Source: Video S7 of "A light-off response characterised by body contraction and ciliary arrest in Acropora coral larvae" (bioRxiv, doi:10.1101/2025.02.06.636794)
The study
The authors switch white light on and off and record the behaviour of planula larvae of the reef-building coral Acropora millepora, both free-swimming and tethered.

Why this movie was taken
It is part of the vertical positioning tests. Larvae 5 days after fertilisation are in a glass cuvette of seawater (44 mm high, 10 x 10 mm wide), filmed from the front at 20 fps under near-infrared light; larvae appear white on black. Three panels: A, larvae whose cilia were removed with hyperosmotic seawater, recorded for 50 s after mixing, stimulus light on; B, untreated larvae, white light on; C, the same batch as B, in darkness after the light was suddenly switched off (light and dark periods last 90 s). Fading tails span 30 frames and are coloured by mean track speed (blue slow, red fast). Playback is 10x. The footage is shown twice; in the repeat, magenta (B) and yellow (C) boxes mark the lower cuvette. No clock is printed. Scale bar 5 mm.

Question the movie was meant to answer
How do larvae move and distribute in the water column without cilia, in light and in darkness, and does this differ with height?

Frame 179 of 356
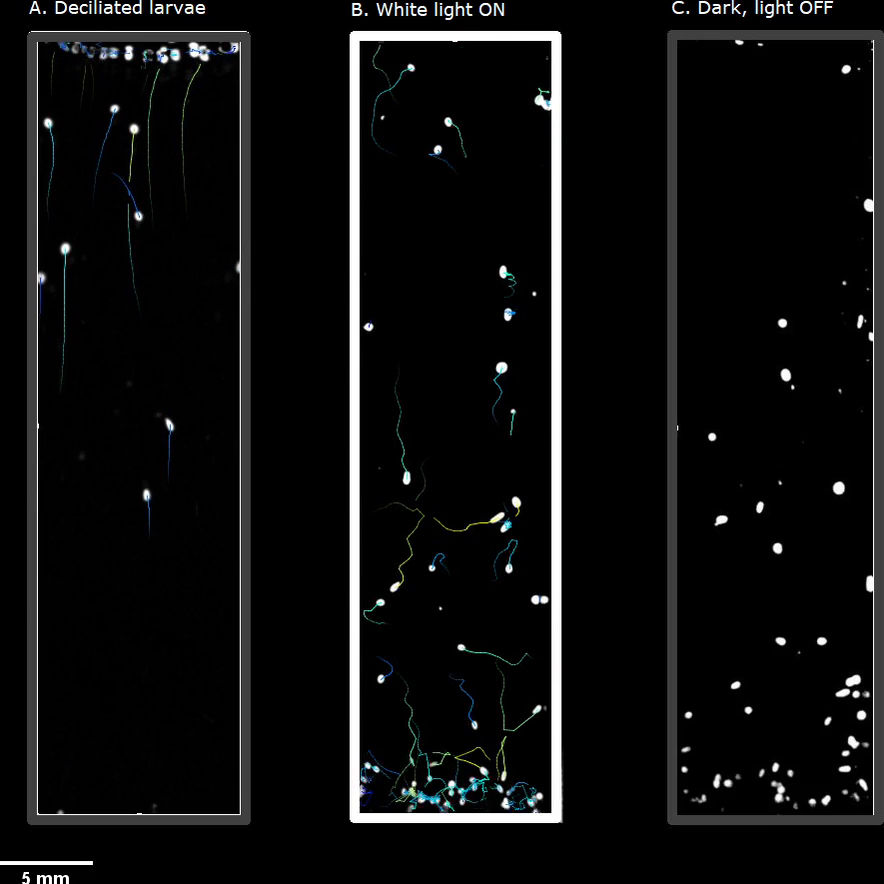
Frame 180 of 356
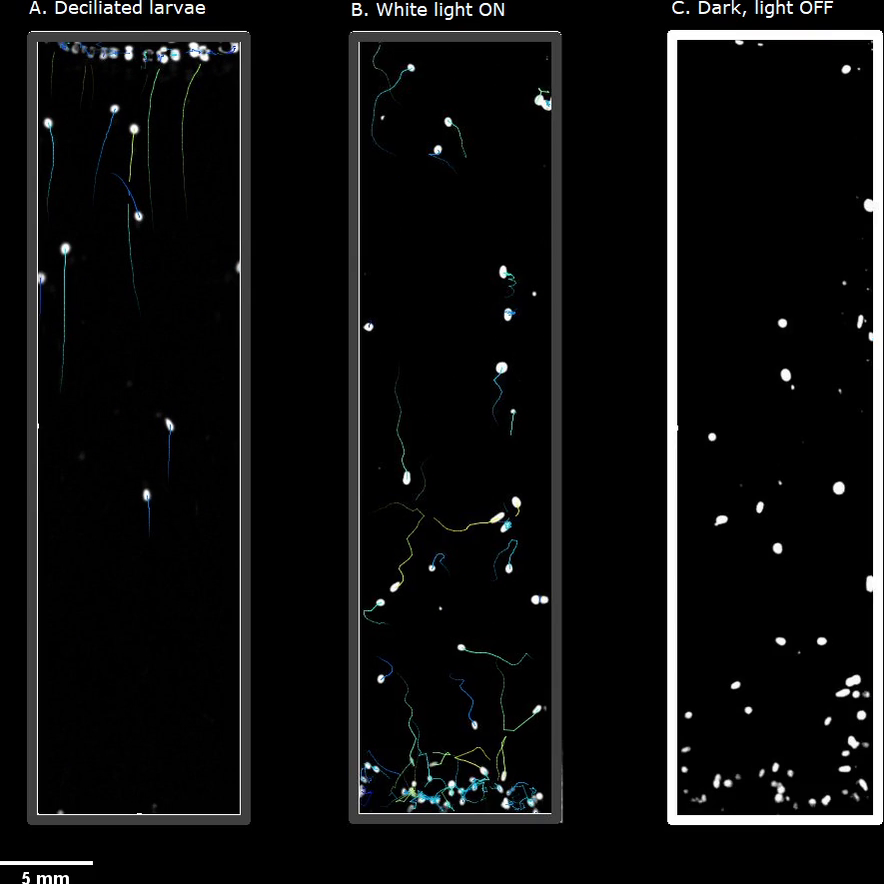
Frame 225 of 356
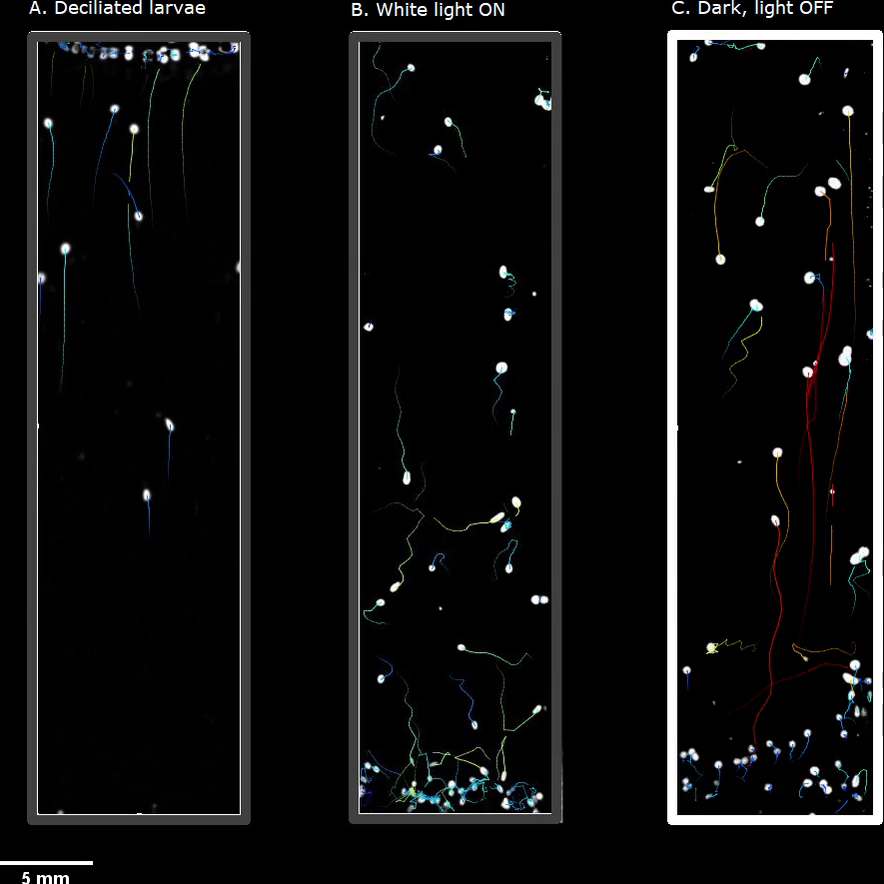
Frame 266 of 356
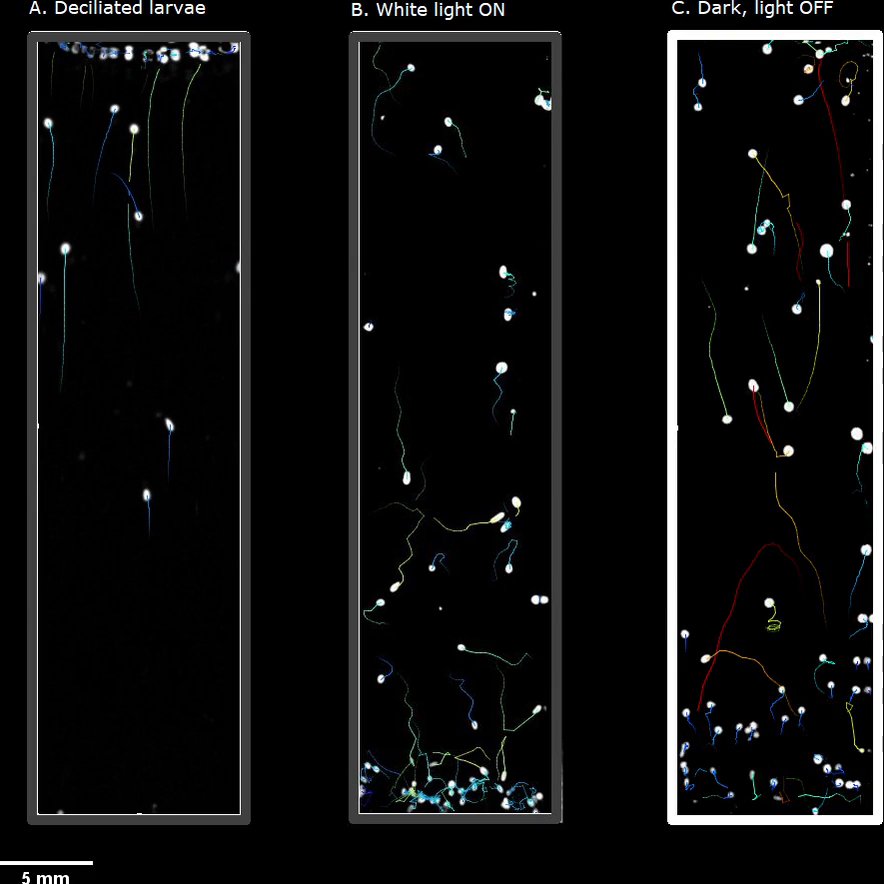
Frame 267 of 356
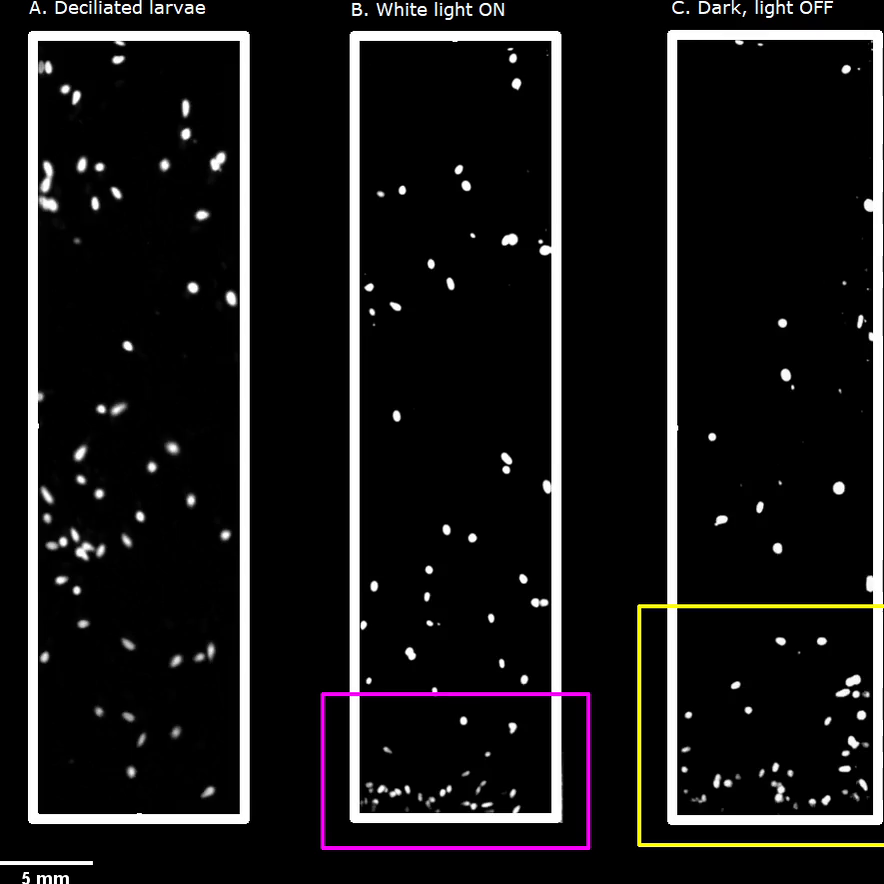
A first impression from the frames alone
Bottom larvae lift at a strikingly uniform slow rate, without being drawn toward the rising stream above. Seen: most bottom larvae leave short, near-vertical tails of similar length, and the upper edge of the group rises as a loose front. Deciliated rise speeds differ several-fold. Specks and larvae ascend fast just above, near one wall, yet the bottom tracks show little common sideways movement toward that stream. Inference: a circulation cell reaching the floor should draw bottom water sideways. The cell may instead close above a calmer or density-layered bottom zone, or the round larvae may share a regulated state in which residual beating nearly balances buoyancy. Passive variation in lipid alone would be expected to spread the speeds.

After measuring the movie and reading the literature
Coral larvae drift upward slowly after lights-out
After the light goes off, 22 of 23 quietly drifting coral larvae tracked near the bottom of one cuvette rose about twenty times slower than larvae stripped of cilia, but at clearly different speeds and not at one shared speed.

What cannot be tested comes first: the movie shows no cilia, no usable tracer at the floor and no density profile, and the deciliated larvae may be another batch. The cause of the slow rise is therefore open, and everything below rests on one dark period of one batch.

Coral planulae of this age are buoyant; without cilia they float to the top. The first reader saw bottom larvae rising slowly after light-off, seemingly all at one rate, without being drawn toward a stream above. I tracked all three panels.

The slow rise is there. Of 37 bottom tracks, 23 are smooth, and 22 of those 23 rise, on average at 0.032 mm/s against 0.66 mm/s for 14 deciliated risers, with no overlap. The group lifts as a loose front, which the lit panel does not show. Sideways drift averages zero. The other 14 tracks are jagged, and 6 of them sink.

The uniformity fails. Relative to the mean, speeds vary by 0.71 in bottom larvae and 0.38 in deciliated ones. They are not less variable; whether they are more variable depends on whether wall larvae are included. Fixed-length tails coloured blue for slow probably made them look alike.

Is the bottom water calm? Eight larvae climbed at least a fifth above their starting height, and all eight stayed below the speed-up that a flow growing from the floor predicts. Objects higher up do rise fast side by side. Against this, across larvae the faster ones sit higher, and the constancy of individual speeds weakens to r 0.44 (n=14) away from the wall with a loose filter. I favour calm bottom water, at about 65%.

Why twenty times slower than free flotation? Residual beating is plausible: several tethered larvae keep or regain aboral flow in the dark (Fig. S4), and larvae in the horizontal movie loop. But other tethered larvae stop fully, and none of the 23 smooth bottom larvae floats at full speed. Sorting of less buoyant larvae to the bottom fits as well, although the deciliated panel has an empty bottom by frame 45. Drag alone seems too weak (inference).

The paper already states that bottom larvae float 'very gradually upwards', short of the deciliated rise, and that cilia may hold position. Figs 6, 7, S5, S6 and S7 give the pooled version, and the published paper adds drag. What remains new is a set of per-larva numbers. The surprising part does not hold, so I score it low.

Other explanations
1. Circulation cell reaching the floor (about 18%). For: a rising stream is seen higher up (neighbouring objects at about 0.3-0.7 mm/frame); pooled speed rises with height (rho 0.63). Against: no lateral convergence; 8 of 8 climbers below the linear-flow prediction; one larva left the bottom group at 0.19 and later about 0.5 mm/frame while a neighbour rose at 0.02 (1 event; track swaps possible).
2. Dense or layered bottom water (about 12%). For: it would slow buoyant larvae and fits the pooled height trend. Against: larvae climbing from 2.6 to 6.7 mm and from 1.5 to 5.5 mm kept nearly constant speed (2 larvae). No profile exists.
3. Less buoyant larvae sorted to the bottom (part b of the best explanation). For: wide, mostly persistent individual speeds. Against: about 17-29 blobs lie in the lowest 9 mm of panel C (x below 835), but 0 in panel A by frame 45, and 0 of 14 deciliated risers is below 0.2 mm/s; 1 further deciliated track, near the floor, sank. Mixing and a possibly different batch weaken this.
4. Extra drag and smaller size. The published version invokes drag. As sole cause unlikely: 20-fold is too much (inference); blob area about half that of panel A gives about 2-fold under Stokes drag.
5. Display effect. Tails have a fixed 30-frame span and blue means slow, so slow larvae all carry short blue tails; likely source of the impression of uniformity (inference).
6. Salt left from deciliation: larvae were washed; untested.

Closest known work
Nearest: PMC13245902 (opened in passages), the J Exp Biol version of the source: same movie and same statements, and adds that arrested cilia may raise drag and slow buoyant ascent. Left as new: only per-larva numbers from one movie. PMC7572417 (opened in passages; A. tenuis step-down photophobic response): same stopping after dimming, and notes that most coral eggs and developing larvae are buoyant; in the passages read no vertical rise was measured. PMC7054338 (search opening only; A. palmata swimming under Sargassum leachate): no light-off. Takeda-Sakazume 2022 and Szmant and Meadows 2006 are cited in these papers but were not opened.

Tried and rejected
Specks as floor tracers: most small detections were tail fragments or stationary spots. A flow gradient from pooled height and speed: not borne out within climbing larvae. Reflections: tracks at x 855 and 867 have matching heights and speeds and are probably one larva and its wall image; dropping x above 860 leaves n=21, CV 0.65. An earlier r of 0.88 (n=16) included such pairs; the values in a check replace it. Claim that bottom speeds are clearly more variable than deciliated ones: narrowed to 'not less variable'. Blob size: rho 0.13 or 0.49, p 0.052, so a size effect is not excluded. The Video S2 motion index was too crude to judge residual beating.

